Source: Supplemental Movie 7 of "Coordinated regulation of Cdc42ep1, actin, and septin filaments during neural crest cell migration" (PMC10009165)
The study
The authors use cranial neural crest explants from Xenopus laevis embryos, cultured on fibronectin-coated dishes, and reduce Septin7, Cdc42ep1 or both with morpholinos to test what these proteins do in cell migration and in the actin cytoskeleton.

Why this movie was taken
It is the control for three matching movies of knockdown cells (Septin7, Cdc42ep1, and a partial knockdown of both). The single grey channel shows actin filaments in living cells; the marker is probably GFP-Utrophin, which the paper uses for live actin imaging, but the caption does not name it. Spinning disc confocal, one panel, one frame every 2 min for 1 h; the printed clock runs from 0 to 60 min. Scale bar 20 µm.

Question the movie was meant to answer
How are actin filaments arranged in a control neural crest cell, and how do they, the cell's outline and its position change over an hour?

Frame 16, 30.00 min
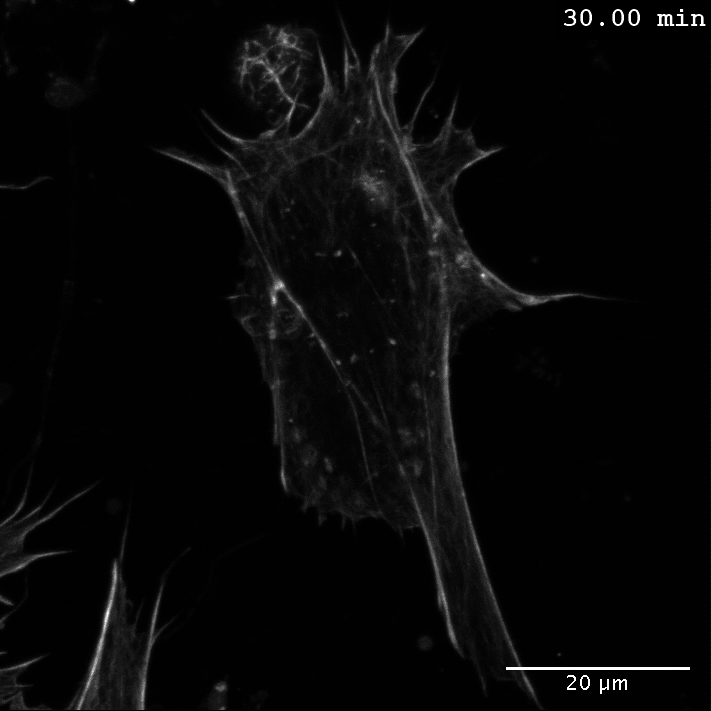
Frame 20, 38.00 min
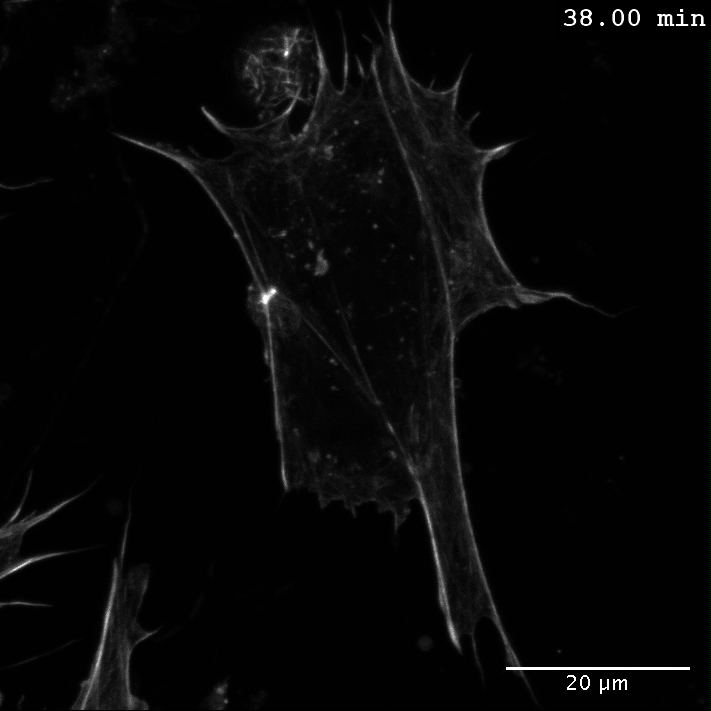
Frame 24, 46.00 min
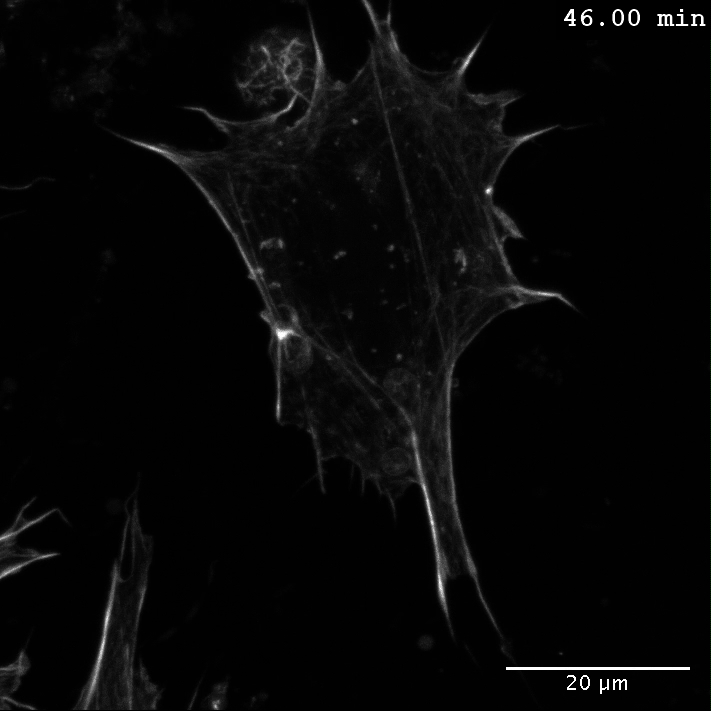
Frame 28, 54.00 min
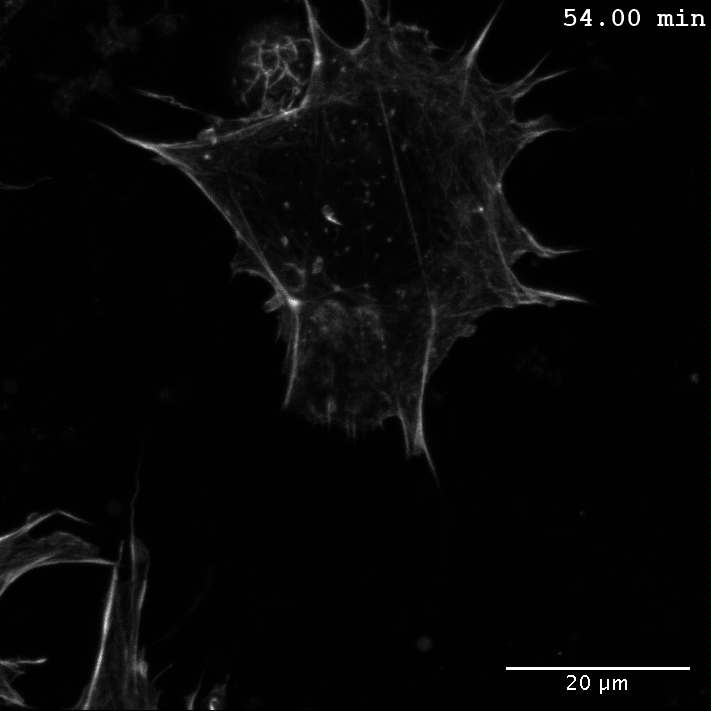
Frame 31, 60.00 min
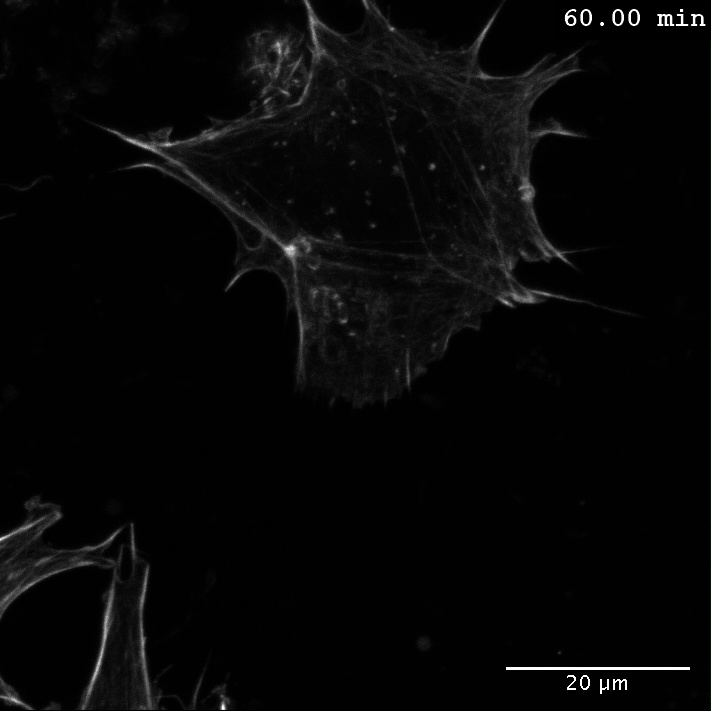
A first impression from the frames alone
Actin-rimmed rings about 4 µm wide go through a sequence: faint outline, beaded bright coat, filled meshwork, diffuse patch. Seen: faint round outlines sit by the node (42-46 min) and by the tail (44-48 min). At 50 min one beside the node has a bright, beaded rim. At 52 min two rounded meshworks occupy this area and at 54 min they are diffuse patches; new rings appear in the rear at 58-60 min. Similar rings turned into patches beside the node at 8-10 and 18-22 min. Established: bleb cortex reassembly and actin coating of macropinosomes or other large vesicles can both look like this. Inference: repeated actin assembly may be triggered on rounded membranes in the low-tension rear. The 2 min interval leaves the identity of individual rings uncertain, and the background does not explain them.

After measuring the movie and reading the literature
Brief actin-lined bubbles in a crawling cell
In one crawling frog neural crest cell, round actin-lined bodies about 3-4 µm wide appear on and off through the hour, some beside a bright actin knot and others elsewhere, mainly in the rear; they may be small blebs or coated vesicles, but the proposed series of stages failed the one test the movie allowed.

The proposed life history, faint outline to beaded coat to meshwork to diffuse patch, did not pass the only test available. With bright node pixels masked, 0 of 6 matches from the 50 and 52 min bodies to their neighbouring frames exceeded the 95th percentile for frames 16-20 min apart. Changing coats lower correlation and 2 min is long for such structures, so the sequence is unshown rather than disproved. Tests of identity (membrane marker, dextran, fast z-stacks) cannot be run on this movie.

What is seen is narrower. In one control Xenopus neural crest cell, 29 round bodies in 16 of 31 frames were marked by eye. Fitted diameters are 2.6-4.1 µm. Contrast exceeds all 60 random sites in 15 of 29 and the random 95th percentile in 20 of 29. The rest, including all three upper tail outlines at 44-48 min and the 54 min patches, do not stand out. Fits beside the node are inflated by its brightness. The 50 min ring is bright and beaded, and two meshworks follow at 52 min in the same area.

Bodies begin at the first frame. Of the 15 strongest, 7 are within 5 µm of the node and 8 are farther away; no test shows that the node attracts them. Overall, 8 of 37 neighbour matches exceed the null cut-off, about 2 being expected, but three sit at the edge of the search range. A few bodies may last 2-4 min.

Small surface blebs seen end-on are my best guess at about 50%. Bulges pass beyond the outline at the node, and two knockdown cells show larger blebs with mesh-like cortex. Published bleb cycles go from actin-poor to coated. Actin-coated macropinosomes, whose dense coat is shed, remain a serious rival. The brightest ring coincides with tail departure, one event; focus may also have shifted, as sharpness falls. Low tension and triggered actin assembly are untested.

The source paper does not report the bodies. Its text gives blebs only to knockdown cells, and Figure 6 shows this cell with arrows on stress fibres, without 50 or 52 min. Normal zebrafish neural crest cells bleb during EMT. What remains new is one spread control cell with bleb-like or vesicle-like actin shells. None of 4 other movies opened repeats it clearly, and no second plain control exists.

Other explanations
1. Actin-coated macropinosomes or other large vesicles, about 30%. For: closed rims inside the outline; a dense gapped actin coat later lost is published (PMC8590015); smaller ring structures are visible in knockdown cells. Against: no formation from a ruffle seen and none followed inward; no tracer.
2. Actin around yolk platelets or other resident bodies, or membrane pressed on them, about 10%. For: Xenopus cells hold micrometre-scale yolk (established knowledge); 5 matches suggest some persistence. Against: most patches do not match neighbouring frames; bright beaded rim unexplained.
3. Unrelated folds or ventral actin patches crossing focus, about 10%. For: mottled rear, falling sharpness, 9 of 29 sightings within the random range. Against: the 15 strongest exceed all random sites.
4. Display or compression artefact, under 1%.

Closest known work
Nearest: PMC3989058 (passages opened), bleb review: growing bleb lacks F-actin, a cortex assembles, contraction retracts it (cites Charras 2006, not opened). Same: actin-poor to coated order. Differs: not this cell or site.
PMC7817837 (passages opened): Lifeact low in expanding, high in retracting blebs of DLD1 cells. Differs: true edge blebs, order followed directly.
PMC8296657 (passages opened): normal zebrafish neural crest blebs during EMT before becoming mesenchymal. Differs: earlier stage, rounded cells.
PMC8590015 (passages opened): new macropinosomes have a dense gapped actin coat, later lost, in RPE1 cells. Differs: identity shown with markers.
PMC10009165 (source, opened): blebs only in knockdowns.
Left as new: only that one spread, migrating control Xenopus neural crest cell shows such bodies. Searches 21-23, 25-27, 36, 37 found no direct match, within openly available titles and abstracts.

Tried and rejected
1. Automatic ring counting (a check returned nothing) gave 63-102 detections per main-movie frame, including fibre gaps; discarded, so no front/rear or between-movie count exists.
2. Unmasked correlation gave about 0.9 for the node ring but the bright node dominated; masked correlation fell to 0.47-0.76.
3. My first draft said about 22 of 29 sightings pass the 95th percentile and that bodies lie mostly beside the node; recounting gives 20 of 29 and 7 of 15 strong bodies near the node, so both were narrowed.
4. Ring B from 52 to 54 min (0.63) was called a candidate for one object; it is just below the threshold and no longer claimed.
5. A statistical test of coat order and of control versus knockdown numbers was not possible: no body is followed through three stages and there is one cell per condition.
6. Sightings were chosen by eye and random sites were not, so contrast is selected in favour of rings.

